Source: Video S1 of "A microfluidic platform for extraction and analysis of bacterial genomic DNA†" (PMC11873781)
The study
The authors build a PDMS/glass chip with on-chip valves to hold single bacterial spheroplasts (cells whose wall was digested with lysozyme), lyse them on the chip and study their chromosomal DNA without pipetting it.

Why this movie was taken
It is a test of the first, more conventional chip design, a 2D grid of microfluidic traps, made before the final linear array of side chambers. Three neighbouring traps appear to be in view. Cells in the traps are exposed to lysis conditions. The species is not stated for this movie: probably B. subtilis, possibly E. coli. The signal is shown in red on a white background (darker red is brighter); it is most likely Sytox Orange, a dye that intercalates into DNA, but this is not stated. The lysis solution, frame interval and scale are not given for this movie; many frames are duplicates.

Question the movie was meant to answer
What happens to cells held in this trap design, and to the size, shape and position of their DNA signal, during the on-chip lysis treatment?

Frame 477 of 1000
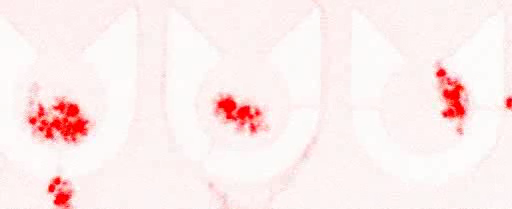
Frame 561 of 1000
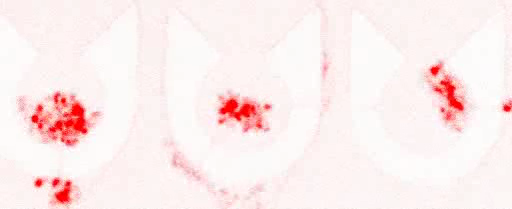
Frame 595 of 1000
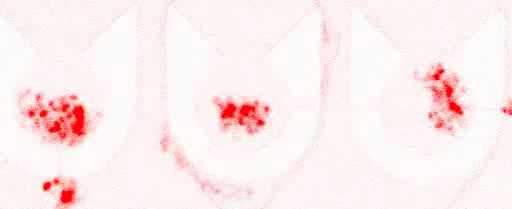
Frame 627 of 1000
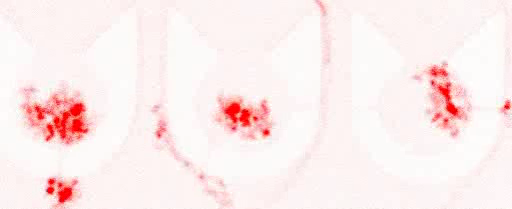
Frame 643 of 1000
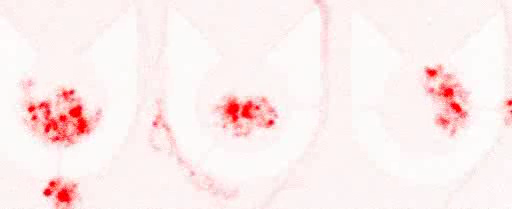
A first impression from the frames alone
One compact DNA spot seems to keep its identity and rim position for over half the movie, through a flow surge. Seen: from about 434 a small saturated spot sits at this rim in almost every sampled view, including just before and after the 688-697 surge, while the DNA around it turns from solid to diffuse. Identity is inferred, because the frames between samples were not tracked and the spot is less distinct near 595, 886 and 942. Established: a bare DNA coil should not hold long-lived dense points, whereas bound proteins, entanglement or membrane remnants can. Inference: the spot may be a resistant, locally condensed domain, a membrane-attached site, or DNA stuck to the chamber wall. Notes 8 and 17 treat the spots as a population; one persistent spot is a stronger and more testable claim.

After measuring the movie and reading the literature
A dense DNA spot survives while DNA spreads
In this one movie, after cells burst in three neighbouring traps, one small dense DNA spot per trap could be followed far longer than chance tracking would give; the best followed one drifted and stayed compact while the DNA around it spread out, but what holds it together was not tested.

Limits first. What holds the spot together was not tested: this movie has one DNA channel, no protein or membrane label and no proteinase control. Repetition in the paper's other movies was tested and is not shown.

When spheroplasts burst in these traps, solid DNA blobs open into a speckled network. The first reader proposed that one speck on the left rim is a single object for over half the movie. The dot separates from the solid DNA at about frames 381-435 and is visible through nearly every decoded frame to about 845. Under one-to-one linking it is the only one of 728 left-trap tracks to outlast both chance models: 177 decoded frames (505-857), against 141 for the best of 20 shuffled runs and 111 for the best of 6 surrogates with the same fluctuation spectrum. The margin is real but modest. Strict linking breaks near 495-505, and after about 857 a companion dot and fading leave identity open. I therefore confirm the first reader's claim only in part.

The dot keeps its width and, within clipping, most of its displayed signal while network area grows by two thirds. It wanders about 15 pixels while the trap holds within 0.6, and shifts 4.2 pixels in the surge as the network centre shifts 4.4. Fixed wall attachment is unlikely. Coupling to adjacent DNA between frames is weak, so a loosely held object is not fully excluded.

In this movie, 3 of 3 traps have one isolated compact track above both nulls. In the grid flow movie the margin is 87 to 85. In the side-chamber movie neither chamber beats shuffling, although both beat the surrogate. The claim covers three traps of one movie and no wider group.

The likeliest reading is a condensed DNA region that resists unfolding. Bound protein, entanglement and a membrane scrap remain possible causes. The authors show bulk protein leaving within seconds, which counts against protein but does not exclude a few bound complexes.

The source paper measures area, radius and protein loss and does not discuss persistent spots in the text and figures examined, though Fig. S1c shows specks. The nearest opened paper, PMC12618494, shows stable condensin-linked DNA blobs in released E. coli chromosomes. What is left as new is small: one spot followed through decondensation, probably in B. subtilis.

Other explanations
Percentages overlap.
1. Side wall or fixed in trap (5%): against, wanders about 15 px with trap drift under 0.6 px. Brief floor or roof contact, as with PEG, is not excluded.
2. Debris or loose particle (10%): against, emerges from the DNA and moves with it in the surge; for, only weak coupling to adjacent DNA.
3. Successive density peaks at one place (20% before 857, 45% after): against, 177 frames against 141 and 111 in the nulls; for, the modest margin, the break near 495-505, late companion and fadings.
4. Membrane remnant (15%): no membrane label; detergent lysis, if used here, argues against.
5. Clipping or focus (10%): clipping is real; peak stays about 4 times background at 7% clipping; contrast does not follow sharpness of the rest of the left network or middle trap (-0.08, -0.05).
6. Slow ordinary entangled coil without binder (25%): cannot be separated without proteinase and a frame interval.

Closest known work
PMC12618494 (opened), nearest: E. coli chromosomes released on chip form stable blobs that survive repeated electric stretching; MukB spots coincide with blobs (2-9 clusters per chromosome; about 90% of dye-labelled blobs coincide with the remaining MukB spots); without condensins local blobs go. Same: dense lasting blobs in a released quasi-2D chromosome. Differs: E. coli, hypotonic lysis, protein labels. Left as new: following one spot frame by frame through decondensation, probably in B. subtilis; I saw no such track in the passages read.
PMC11873781 (opened): source; spots not analysed.
Abstracts only, not opened: PMC6522522 (blob-like domains splitting and merging in live E. coli); PMC4725763 and PMC4442127 (B. subtilis SMC clusters and DNA entrapment), plausibility only.

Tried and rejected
Shared-peak tracking: tracks converge and inflate lifetimes. 4 px link limit: lost the spot after 30 decoded frames. Three-run shuffles understated chance (92 against 141 in 20 runs). The middle-trap track 437-999, which I first counted as a counterpart, has peak/background of only about 2 and starts in the large solid core, so it is not counted as a compact dot. Before about 381 the track lies inside saturated DNA. Seconds and base pairs not given: no frame interval, clipped signal, several cells in the left trap.

